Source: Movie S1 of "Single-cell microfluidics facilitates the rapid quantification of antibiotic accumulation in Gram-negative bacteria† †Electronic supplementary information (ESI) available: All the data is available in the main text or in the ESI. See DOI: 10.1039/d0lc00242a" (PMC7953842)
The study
The authors confine Escherichia coli in a microfluidic "mother-machine" chip, dose them with the antibiotic ofloxacin, and use the drug's own fluorescence to measure uptake in single cells, comparing strains and growth conditions.

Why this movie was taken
It is the example recording of the assay. Wild-type E. coli (BW25113) sit single file in narrow side channels (25 µm long, 1.4 µm high and wide) that open onto a main channel 100 µm wide, presumably the broad area on the right. Ofloxacin (12.5 µg/ml, 100×MIC, in PBS) is perfused through the main channel at 37 °C. Single greyscale epifluorescence view, 365 nm excitation; no dye is added. Signal comes from ofloxacin and from the cells' own auto-fluorescence; the area was bleached for 5 s before the drug flush. The caption does not say whether these cells are growing or in stationary phase. Images about 5 s apart; printed clock 0 to 400 s. Scale bar 25 µm.

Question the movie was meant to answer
How does fluorescence in the main channel and in the confined cells behave over time during drug perfusion?

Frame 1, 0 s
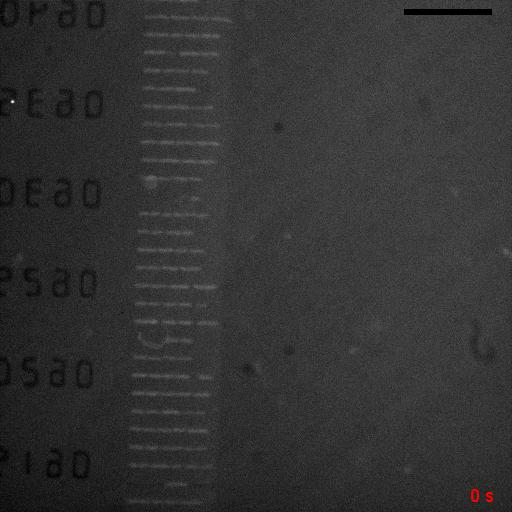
Wild-type E. coli lie end to end in dead-end side channels, which receive solutes by diffusion from the perfused main channel at their open ends. Ofloxacin should reach each cell within seconds of flooding that channel, so the assay mainly probes the cell envelope. From other work, fluoroquinolones cross the outer membrane largely through porins, OmpF above all [PMC7822003], and then diffuse across the inner membrane, while AcrAB-TolC pumps some back out [PMC10819720]. Inside, they bind DNA gyrase and topoisomerase IV on DNA. Cell fluorescence should therefore report the balance of entry, binding and efflux, once the cells' own signal and the drug around them are subtracted.

At 0 s the system looks drug-free, or nearly so. The cells are brighter than the medium, and the main channel is slightly dimmer, not brighter, than the strip beside its border, the opposite of what dissolved ofloxacin would produce. The cells' glow is thus most likely residual auto-fluorescence after bleaching, probably in large part from NAD(P)H, which 365 nm light excites. Most side channels hold several rods separated by faint gaps, and a few are nearly empty. A ring-like structure about 8 µm across is too wide for a 1.4 µm channel, so it is probably debris or a chip feature rather than a confined cell. This frame cannot show growth state or viability.

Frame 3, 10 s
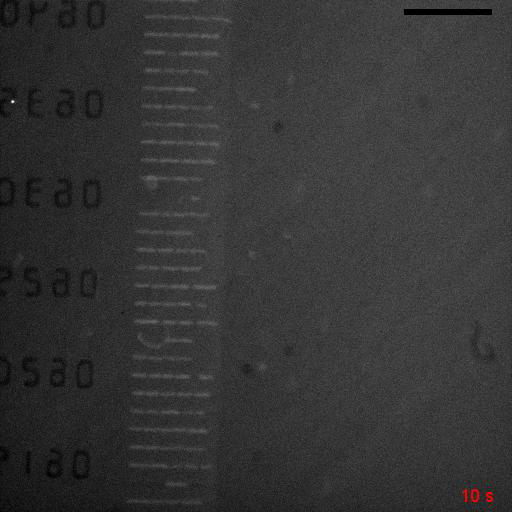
The confined cells are still close to their pre-drug baseline, but the fluid beside them has begun to change. The main channel brightens a little in each frame, about 5% over these 10 s. Lamp drift is an unlikely cause, because the solid chip beyond the cells stays level. The incoming fluid is probably slightly more fluorescent than the fluid it replaces, either because it carries a trace of ofloxacin or because the medium differs. The channel is still no brighter than the strip at its border, so any drug present must be dilute. The cells' own glow hardly changes, which fits a baseline left by the initial bleaching.

In the main channel, small bright bodies occupy new places in each frame while at least one stays put. The moving ones are probably loose bacteria or particles carried by flow, although swimming is possible. The trapped rods largely hold position, sheltered from that flow, and 10 s is too short to reveal growth.

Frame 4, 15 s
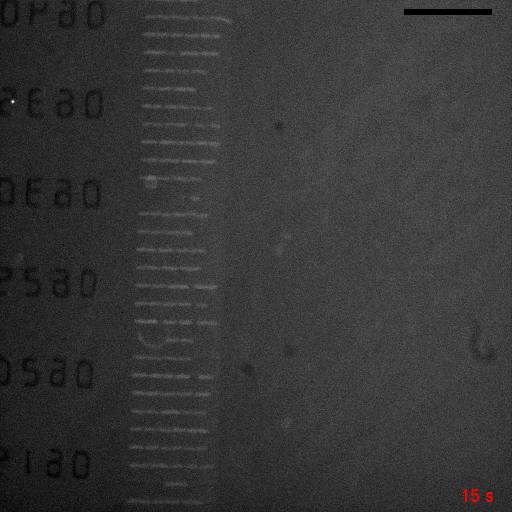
The trapped cells are probably still waiting for most of the drug. Their glow, the gaps between them and their positions are close to those at 10 s, so this signal is still mostly auto-fluorescence rather than ofloxacin. The main channel has brightened by a further 5% or so since 10 s, but it is still no brighter than the strip around the cells beside it. Fluid is therefore being exchanged, with at most dilute drug at the channel mouths, and the nearly flat cell signal says nothing yet about porins, efflux or target binding.

Most faint bodies in the main channel have turned over, which suits loose bacteria being swept through, although 5 s gaps do not allow tracking. One keeps exactly its place from 0 s and is probably stuck to the channel wall. One outermost cell pokes from its side channel with its free end bent, as before. Flow may be pushing on this exposed end, making it probably among the first cells to meet the drug.

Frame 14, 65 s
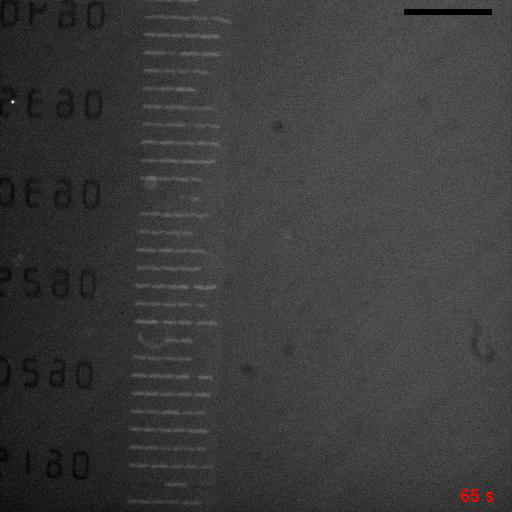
The cells now see a slightly more fluorescent surrounding fluid, and their own signal has edged up with it. The main channel brightens until about 35 s, to roughly a fifth above its 0 s level, and then stays nearly level to 65 s. Over the same 50 s the cells' signal above the medium beside them grows by about 10%, in nearly every row. A dilute first portion of ofloxacin entering the cells would fit. Auto-fluorescence recovering after the initial bleaching, or stray light from the brighter channel, would fit as well, so this small rise cannot be assigned to drug. Repeated 365 nm exposure is at least not visibly bleaching the cells.

Drifting bodies still appear in the main channel at 25 and 30 s but become rare from about 40 s, probably because flow has cleared the loose bacteria or particles. Their loss coincides with the brightening, which supports an exchange of fluid. The stuck body holds its place. The trapped rods show no clear elongation, though 50 s is too short to judge growth.

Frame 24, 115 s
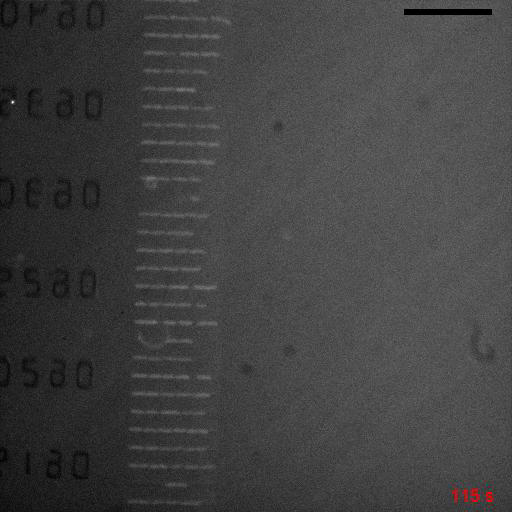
More ofloxacin is probably beginning to reach the cells' surroundings, but the cells show no resolvable further uptake. After a level stretch, the main channel brightens again from about 90 to 100 s and is some 12% above its 65 s level by 115 s, accelerating frame by frame. The rise is confined mainly to the channel and the strip beside it, which argues against a lamp change. It looks like the dilute leading edge of the drug, smeared out by flow and mixing in the tubing.

The rods' signal above their surroundings is almost the same as at 65 s, including the closed-end cells, so there is no sign yet of drug concentrating inside. Ofloxacin's level is probably still too low for porin entry and gyrase binding to add visibly to auto-fluorescence. Most cells and gaps keep their positions, although one outermost cell slides inward by roughly 1 µm, probably passively. The stuck body in the main channel also stays put.

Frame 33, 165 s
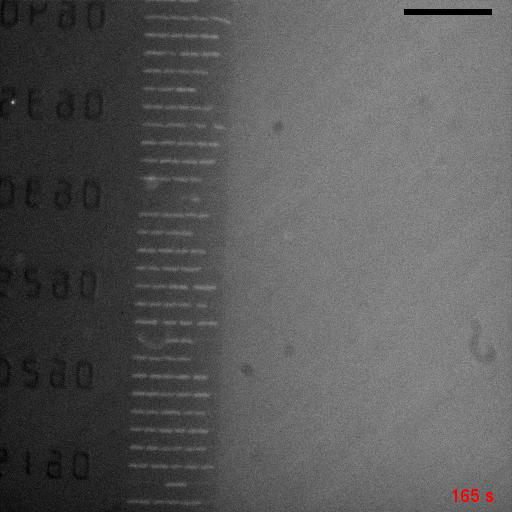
Ofloxacin has now reached the cells' surroundings. The main channel brightens at an accelerating pace, clearly from about 140 s, and by 165 s it is about half as bright again as at 115 s and ends in a distinct step at the side-channel mouths. The rise is still under way, so the cells face an increasing dose rather than a sudden one.

At this drug's size, diffusion along 25 µm should take about a second, so even the innermost cells are probably exposed. The side channels probably look dim because they hold only a thin layer of drug. The rods' signal above the medium beside them has begun to climb in every row, by roughly a quarter since 115 s, which fits early porin-mediated entry. Their sharper, better separated look owes much to a refocus between 150 and 160 s, but light summed across each rod, which blur should affect less, rises too. Stray light from the main channel could still add to it.

One outermost cell slid about 2 µm toward its mouth between 160 and 165 s, while another continued to edge inward. These shifts are probably flow or pressure disturbance, not growth.

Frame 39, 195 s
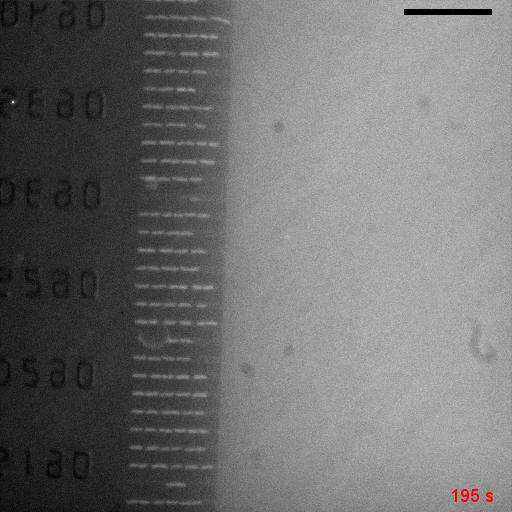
The confined cells are now bathed in a rapidly rising ofloxacin dose and are probably taking it up. The main channel brightens throughout these 30 s, so delivery is still under way. The rods' signal above the medium beside them rises by about 30%, in every row. Cells at the closed ends brighten by a similar proportion, where stray light from the main channel is weaker, which favours real entry. Focus is steady over this interval, so sharpening does not explain the rise. From other work, porins would admit the drug to the periplasm, and gyrase and topoisomerase IV would bind part of what reaches the cytoplasm. The light from a whole cell cannot separate these pools or show how much efflux removes.

The outermost cell lying apart at its channel mouth is still there at 170 s but gone by 175 s, probably carried off by flow. The bent cell at another mouth remains. In two other rows the cells nearest the mouth slide slightly inward. The remaining rods keep their places, with no visible lysis or clear elongation.

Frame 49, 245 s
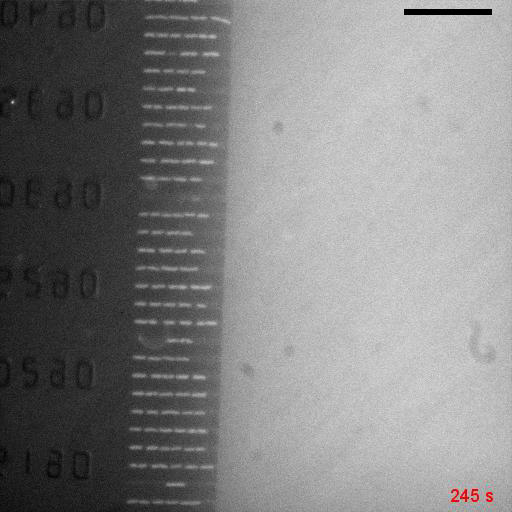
The cells now face ofloxacin that is nearing a steady dose, and they are still accumulating it. The main channel brightens until about 230 s and then changes by only 1-2%, so drug delivery is levelling off. The rods' signal above the medium beside them grows by about a third from 195 to 245 s, in every row and at the closed ends too, and it has not flattened with the channel. The strip around them brightens as well, but the increase remains after that local glow is subtracted.

The cells therefore trail the drug outside. Slow passage across the envelope, continuing binding to targets on DNA and efflux by AcrAB-TolC could each delay a balance. Near neutral pH, the uncharged form of ofloxacin probably carries most of the flux across the inner membrane.

One faint body in a nearly empty side channel brightens far less than its neighbours; it may be a damaged cell with little left to bind drug, or simply out of focus. The body stuck in the main channel stays in place, though harder to see against the drug around it.

The rods keep nearly their places without visible lysis or elongation. In other work, fluoroquinolone killing and SOS filamentation take much longer, and PBS offers no nutrients for growth.

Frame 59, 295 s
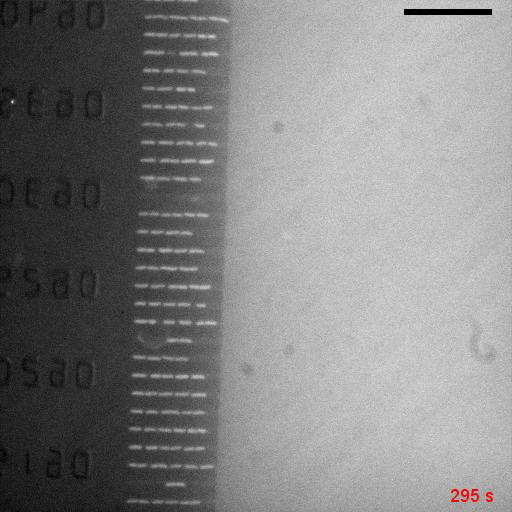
The cells keep loading ofloxacin although the dose outside has stopped rising. The main channel peaks at about 260 s and by 295 s has slipped about 1%, yet the rods' signal above the medium beside them grows by a further 15% or so from 245 to 295 s, in every row and at the closed ends too. Because the channel is not brightening, spill-over from it cannot easily explain the gain. Entry therefore probably still exceeds leakage and AcrAB-TolC efflux, and the drug may still be filling binding sites at gyrase, topoisomerase IV and elsewhere. In older bulk assays, quinolones entered E. coli in about 10 s and then accumulated more gradually for about 30 min [PMC5100933], so a slow second phase would be no surprise. The signal cannot be turned into an internal concentration without calibration.

The faint body in the nearly empty side channel remains dim. The bent cell's exposed end looks slightly straighter, probably because flow shifted it. The other rods keep their order and outlines, so at 100×MIC there is still no visible lysis; intact outlines do not show that the cells remain viable.

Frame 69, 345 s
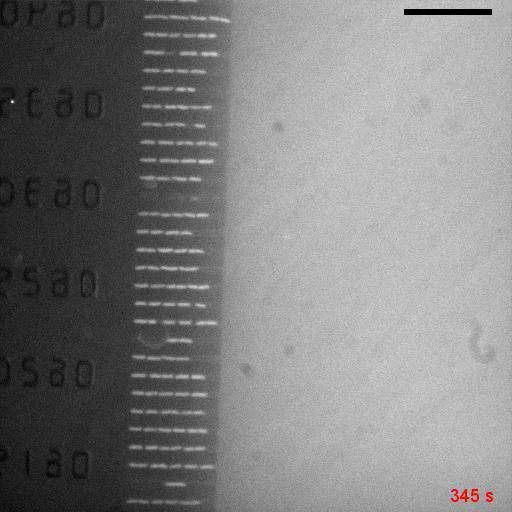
The cells are still gaining ofloxacin, but more slowly. From 295 to 345 s the rods' signal above the medium beside them rises by about 7%, in nearly every row, roughly half the gain of the previous 50 s. The main channel meanwhile fades by about 3%. The cell and bath signals now move in opposite directions, which stray light or a lamp change cannot easily produce and which favours drug held inside the cells. Net entry is slowing, as expected when leakage, efflux and filling of binding sites catch up with influx, but balance has not been reached. The channel's slight fade could reflect bleaching in the light path or a small fall in delivered drug. In the cells, drug gain outweighs any bleaching by 365 nm light.

A few bodies streak along the main channel past the mouths at 305, 320 and 330 s, so flow continues. The rods keep their order and outlines, with no visible lysis, so there is no sign of drug leaking from burst cells. The bent cell remains at its mouth, still exposed to flow. The faint body in the nearly empty side channel stays dim.

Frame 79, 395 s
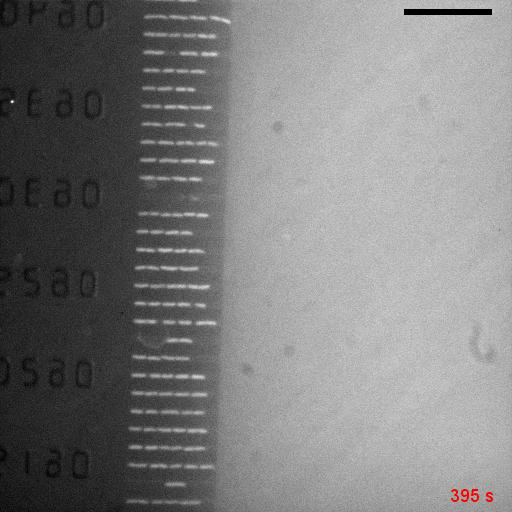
The cells near the end of the recording still accumulating. From 345 to 395 s the rods' signal above the medium beside them rises by a further 7% or so, in every row, while the main channel slips by another 1%. Entry thus still slightly exceeds leakage and efflux, more than two minutes after the dose outside peaked. Measured between baseline and the last frames, the main channel reaches half its rise at about 175 s and the cells reach half of theirs at about 220 s. At 245 s, with the bath at full strength, the cells have gained only about 60% of their final increase. Their uptake therefore extends over minutes, though gradual delivery hides the fastest part, and porin entry, AcrAB-TolC efflux and target binding cannot be separated. A slow photochemical change in drug or cell is not excluded without a drug-free control.

The rods keep their order and outlines, without visible lysis or elongation, as expected for minutes in nutrient-free PBS. The bent cell's exposed end is again slightly more angled, probably shifting with flow, and occasional bodies still streak through the main channel.

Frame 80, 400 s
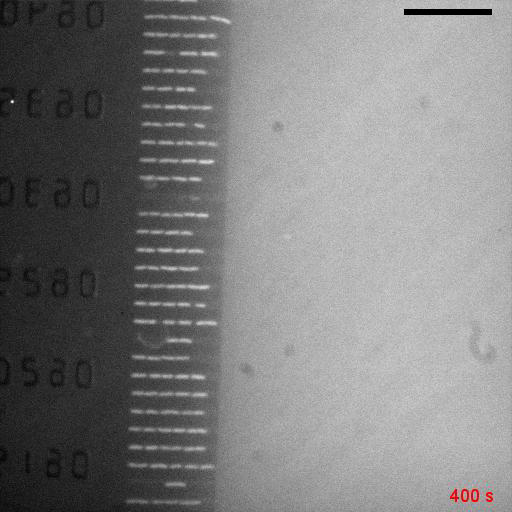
The cells show no change large enough to judge in these last 5 s: the rods keep their order, outlines and brightness within flicker, as does the main channel, and the bent cell stays at its mouth. Five seconds is too short to tell slow gain from balance.

Over the whole recording, the main channel gains a small early step by about 35 s, rises steeply between about 140 and 230 s, peaks near 260 s and then fades by about 5%. The confined cells start their main rise at about 130 s, lag by some 45 s at the half-way point and are still climbing slowly at the end, to between two and three times their baseline signal after subtracting the glow beside them. Delivery set the start of uptake, but events in the cells, at the envelope or the binding sites, set how long it lasted. The local subtraction removes much of the drug and stray light around the rods, though not auto-fluorescence changes. One wild-type strain alone cannot separate porin entry, AcrAB-TolC efflux and gyrase binding, and a rising drug signal does not show whether the cells survive.

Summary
Dead-end side channels hold wild-type E. coli in the flow's shelter, while ofloxacin diffuses in from the main channel. Cell signal combines auto-fluorescence, internal drug, and drug or stray light around the cell.

- 0 to about 90 s: the main channel brightens by about a fifth until 35 s, then stays nearly level. Cells edge up by about 10%; auto-fluorescence probably dominates.
- About 90 to 165 s: the main channel rises again, clearly from about 140 s, giving a distinct step at the mouths by 165 s. Cells begin their main rise at about 130 s.
- 165 to 245 s: outside drug climbs and levels off. Rods brighten in every row, even at the closed ends, which favours real entry. One outermost cell disappears between 170 and 175 s.
- About 245 to 400 s: the main channel peaks near 260 s and fades by about 5%, while the cells keep rising, ever more slowly.

From other work, drug enters through porins and the inner membrane, leaves partly through AcrAB-TolC and binds gyrase and topoisomerase IV. The late rise suggests that entry still exceeds loss. Older bulk assays found fast quinolone uptake followed by slower accumulation over about 30 min [PMC5100933]. No lysis or clear elongation is visible.

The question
The main-channel part is answered clearly: fluorescence is low at 0 s, slightly higher at 65 s, much higher at 195 s, near its maximum from about 245 s, and slightly lower by 400 s.

The cell part is answered in outline. Above the medium beside them, rods hold a low baseline, start rising as drug arrives, reach half their final gain at about 220 s against 175 s for the main channel, and are still rising at 400 s, at two to three times baseline. Because the cells rise while the channel fades, spill-over is unlikely to explain the late gain, so real accumulation is likely. Auto-fluorescence or photochemical changes are not excluded without a drug-free control. Gradual delivery hides the intrinsic uptake rate. The movie cannot give internal concentration or separate entry, efflux and binding, and shows nothing about strain or growth-condition differences.

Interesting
1. The main channel brightens early, by 35 s, as loose bodies clear, roughly a tenth of the later drug rise. It could be dilute ofloxacin arriving ahead of the main front, which at 100×MIC could already be an active dose, or simply a different medium. Low confidence in the cause. Test: the same flush with drug-free PBS, and a tracer dye to follow the front.

2. A faint body in a nearly empty side channel, and a faint segment in another row, are dim from 0 s and gain much less signal than their neighbours. They may be damaged cells with little DNA-gyrase target left. Low confidence; defocus or debris would fit. Test: propidium iodide and DNA stain, with focus stacks.

3. A few outermost rods outshine their row-mates, some already at 0 s, so drug exposure alone cannot explain it. Auto-fluorescence may vary with metabolic state. Moderate confidence in the difference, low in its cause, given uneven illumination. Test: flat-field correction, per-cell baseline subtraction and an NAD(P)H measurement.

